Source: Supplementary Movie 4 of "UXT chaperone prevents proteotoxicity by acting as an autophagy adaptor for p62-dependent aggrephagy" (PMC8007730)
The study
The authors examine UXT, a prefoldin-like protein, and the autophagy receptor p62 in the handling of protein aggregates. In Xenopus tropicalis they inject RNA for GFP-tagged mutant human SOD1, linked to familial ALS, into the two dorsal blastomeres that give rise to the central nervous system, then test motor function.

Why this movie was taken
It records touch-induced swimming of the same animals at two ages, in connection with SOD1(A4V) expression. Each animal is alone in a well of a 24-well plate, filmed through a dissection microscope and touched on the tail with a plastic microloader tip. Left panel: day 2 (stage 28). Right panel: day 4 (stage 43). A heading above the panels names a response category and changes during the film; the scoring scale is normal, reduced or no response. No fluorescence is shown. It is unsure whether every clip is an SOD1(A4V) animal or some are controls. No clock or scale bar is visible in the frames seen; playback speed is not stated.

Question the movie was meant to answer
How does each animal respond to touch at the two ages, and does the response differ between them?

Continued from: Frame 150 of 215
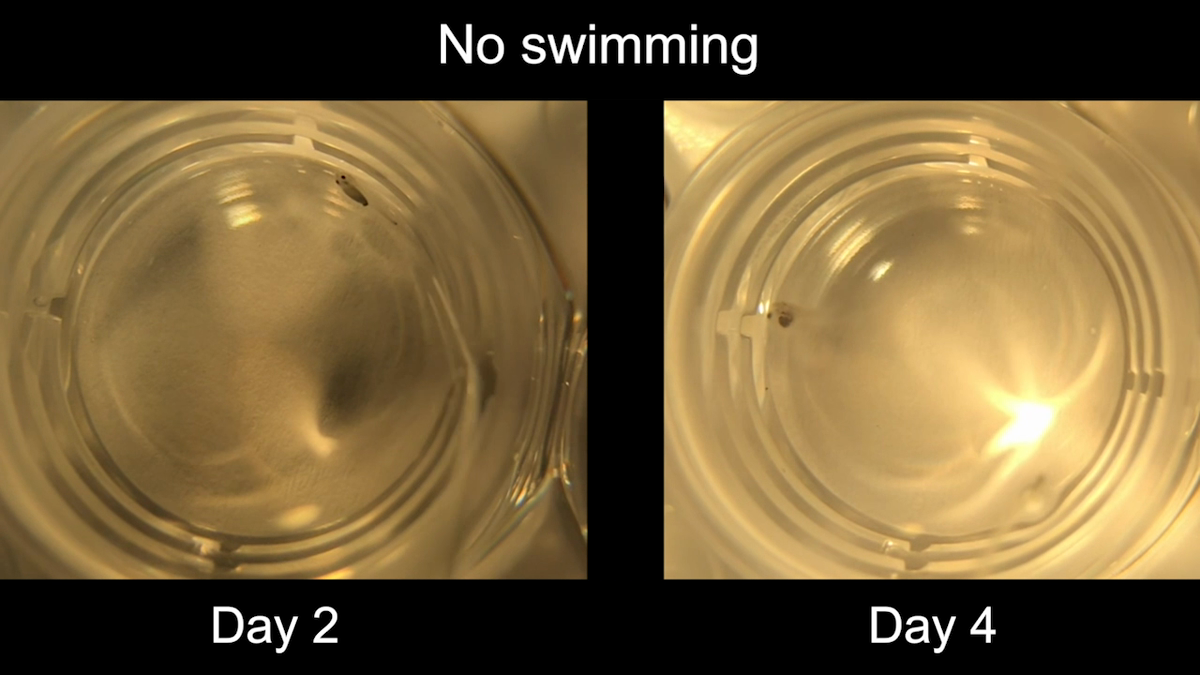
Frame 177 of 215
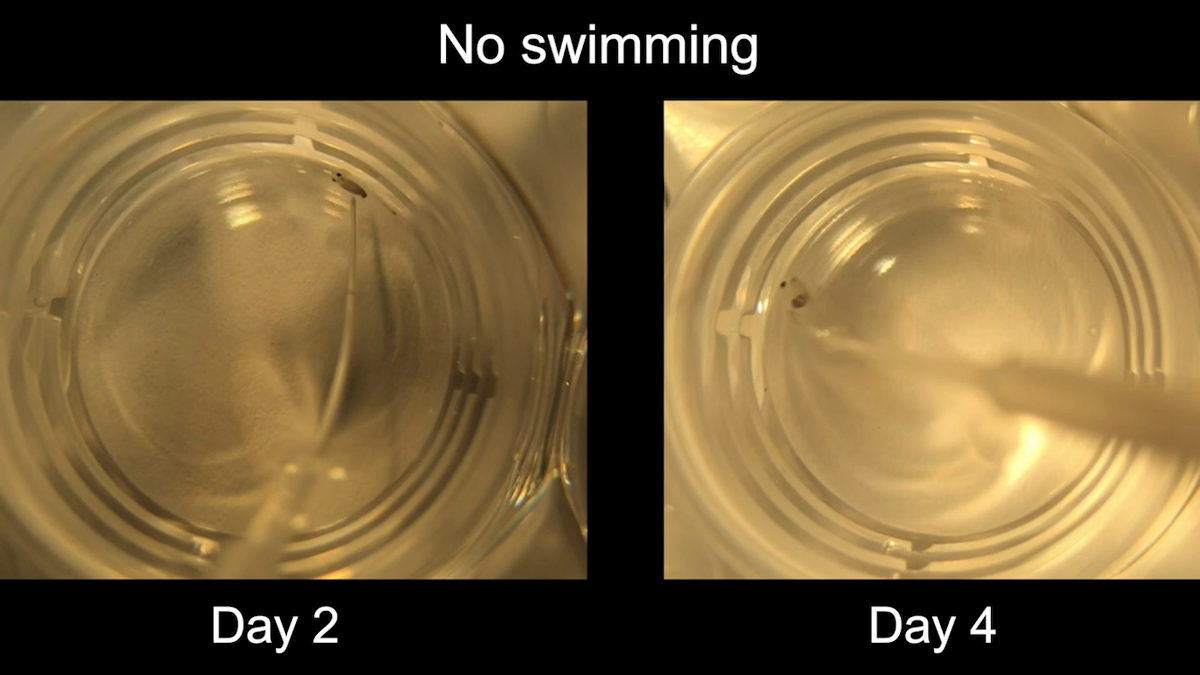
Both animals now receive a close mechanical stimulus, and neither has answered with a swimming bout yet. The day 2 animal holds still while the probe is drawn back and re-aimed. Only when the fine tip meets the underside of its dark trunk near the rear does the trunk tilt, by about 13 degrees toward the wall, the way the tip is advancing. The body then stays in its new position with the tip resting against it. This looks like a push, though a weak flexion is possible. Contact is now convincing, but it has lasted only a few frames. Since swimming in hatchlings starts after a variable delay, and gentle touch may not bring the circuit to threshold (PMC6292811), this pause is not yet a failed response.

The day 4 tadpole likewise rests at the wall until the sweeping tip arrives close behind its trunk. Its eyes and trunk then shift by roughly an eye-spacing or two in the sweep's direction, and the eyes separate as the body turns, again most simply passive. This is its second close stimulus without an escape, so the case for lost swimming at this age is growing. Sensory, spinal, neuromuscular and muscle faults all remain possible, and SOD1(A4V) expression here is unconfirmed.

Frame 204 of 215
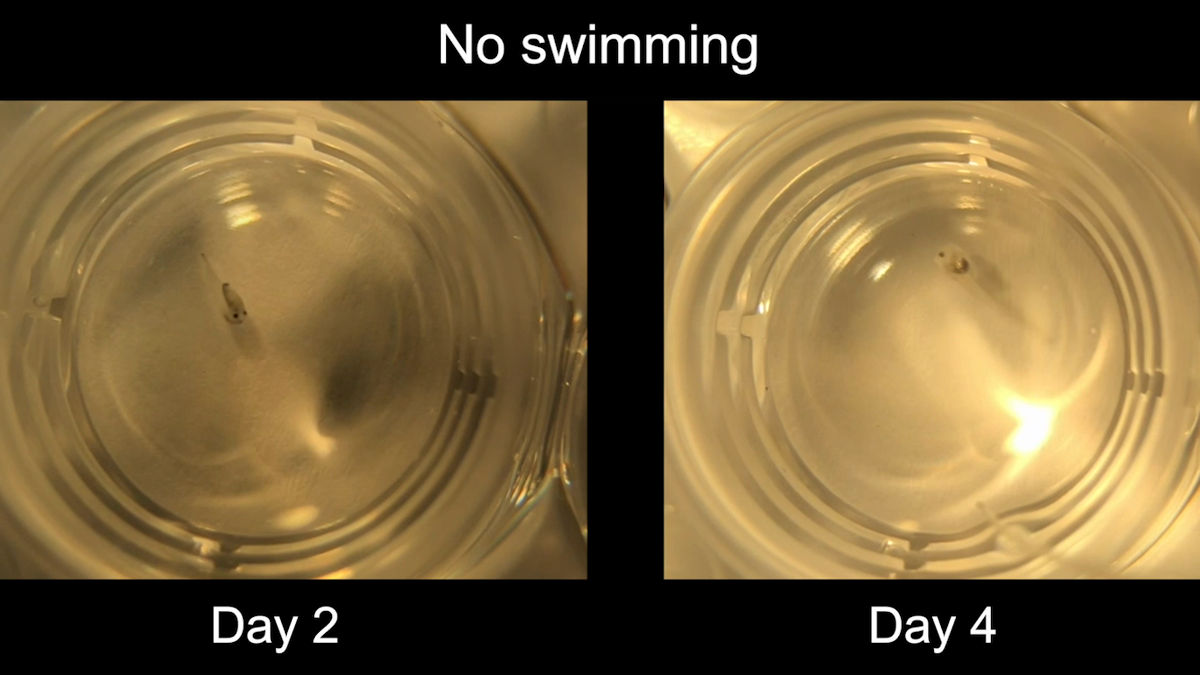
The two ages now diverge: the day 2 animal swims away, while the day 4 tadpole is only dragged. After the tip presses again on the rear of its trunk, the day 2 animal leaves the wall headfirst and turns through about a right angle. In about six frames it crosses over a third of the well. Trunk and tail bend in curves that change from frame to frame, and they keep bending well after the animal has left the probe behind, so the spinal circuit is driving the myotomes rather than the bent tip flicking the body away. It then slows to a creep with its tail nearly straight, as a short episode running down would. Touch sensing, spinal circuit, motor neurons and muscle must therefore all work at this age.

The day 4 tadpole moves tail-first toward the withdrawing probe, with its eyes trailing, and each step shrinks until it stops. Swimming normally drives the body headfirst, so entrained water or a tail caught on the tip is the better explanation.

"No swimming" thus fits only day 4 in this pair. If both clips show one animal, its touch response was lost between the two ages. That fits progressive SOD1(A4V) toxicity, but neither its expression here nor a neuronal rather than sensory or muscle cause is shown.

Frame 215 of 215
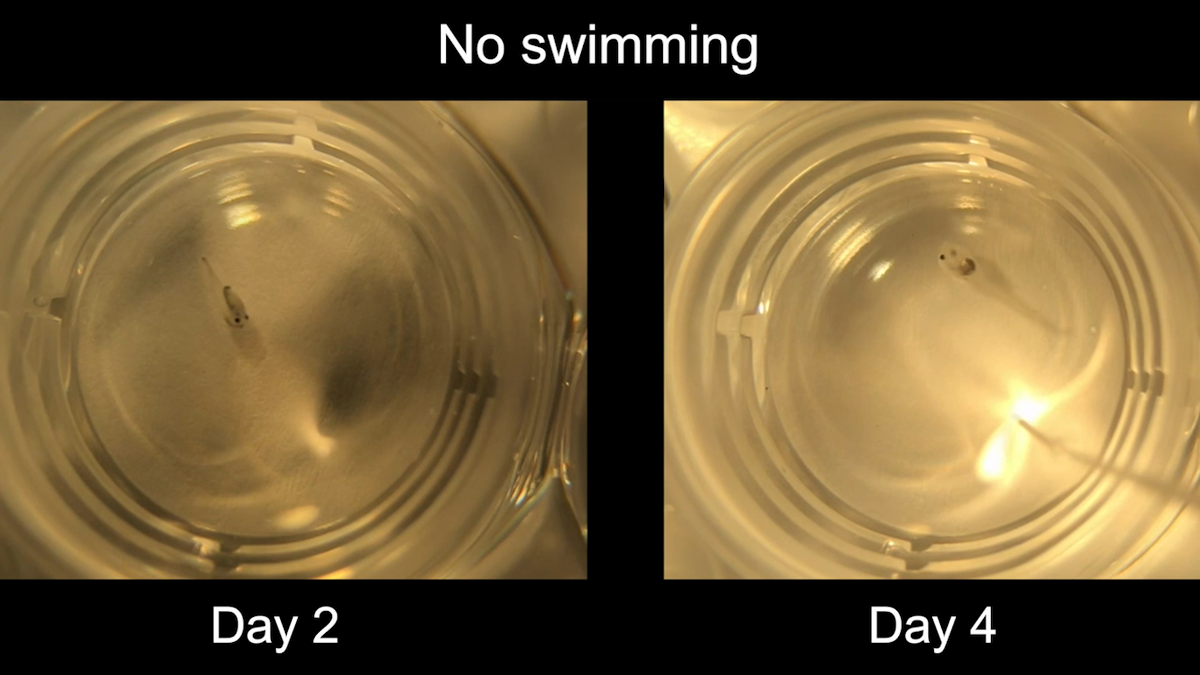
The day 4 tadpole is at rest and shows no spontaneous swimming. Its eyes and dark trunk only settle by a fraction of an eye-spacing while the probe swings back into the well. A long, straight dark streak behind the trunk, probably the nearly transparent tail and its shadow, shows no alternating bends, so no rhythmic drive to the myotomes is evident. The tip is still well short of the trunk when the film ends, so this last approach is not another failed touch.

The day 2 animal has also ended its episode. Its tail lies straight, and its body creeps only slightly headfirst, as residual flow or ciliary gliding could produce.

The film therefore closes with the contrast intact: in the pair scored "Normal" the day 4 tadpole still bent its tail and turned by itself, whereas in this pair only the day 2 animal swam. Lost motor output by day 4 would fit accumulating SOD1(A4V) damage, but touch sensing and muscle were not tested separately, and expression is not shown.

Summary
In *Xenopus*, touch on the trunk or tail is known to excite skin sensory neurons. They bring hindbrain and spinal circuits to threshold after a variable delay, and motor neurons then contract left and right myotomes alternately (PMC6292811, PMC8699619). Touch-evoked swimming therefore tests the whole chain. The film shows two pairs; times are frame numbers because no clock is shown.

In the pair scored "Normal" (frames 1–93), the day 4 tadpole bent its tail and moved with no probe beside it (9–13), travelled along the wall while the probe swept the same way (28–54), made an abrupt step near the tip (69–72), then turned and moved back by itself (79–84). The day 2 animal stayed still until the tip reached it, then swam off with bending trunk and tail (65–76).

In the pair scored "No swimming" (109–215), the day 4 tadpole moved only with the probe or the water it dragged (114–204), then rested. The day 2 animal was first touched at about frame 173, held still, then swam away headfirst (182–188). Misfolded SOD1(A4V) could weaken motor output between the two ages, but its expression is not shown.

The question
The movie answers this partly. Both day 2 animals clearly swam away from the probe. At day 4 the pairs differ: the "Normal" tadpole made brief movements of its own, though none as vigorous as the day 2 escape and none tied to a clear touch, whereas the "No swimming" tadpole showed no convincing swimming during close contact (113–123, 174–186). The film's published description presents two SOD1(A4V) examples in which the same embryo responds fully at stage 28 and not at stage 43. The second pair fits this well. The first does not fit it simply, because of its "Normal" heading and the day 4 tadpole's own movements, so that animal's status stays open. Limits are uncertain contact in the first day 4 clip, tail beats too fast for these frames, one animal per heading and no "reduced" example.

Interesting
1. Both day 2 animals have pigmented eyes and a slender, transparent tail (frames 72–93, 109, 215), suggesting they are older than stage 28. Their reflex circuits may then be more mature than stated. Confidence is moderate to high. Test: stage each animal when filmed and compare it with uninjected siblings.

2. The two day 2 animals differ in delay: the first left within a frame or two of the tip's arrival (64–66), while the second let the tip rest against its trunk for about eight frames (173–181). This could be an early rise in touch threshold, weaker contact, or the known variability of the decision to swim. Confidence is low. Test: apply calibrated touches, measure latency at high speed, and record sensory and ventral root activity.

3. The second day 4 tadpole was turned and carried easily, even tail-first, with its probable tail shadow straight at rest (frames 114–123, 182–215). Postural control may be lost along with swimming, through spinal, vestibular or muscle failure. A companion film describes an SOD1(A4V) tadpole that cannot swim but keeps a normal heartbeat, so such immobility need not mean death. Confidence is low to moderate. Test: score heartbeat and righting, stimulate spinal cord and muscle separately, and examine motor axons, neuromuscular junctions and GFP-SOD1 aggregates in both tissues.

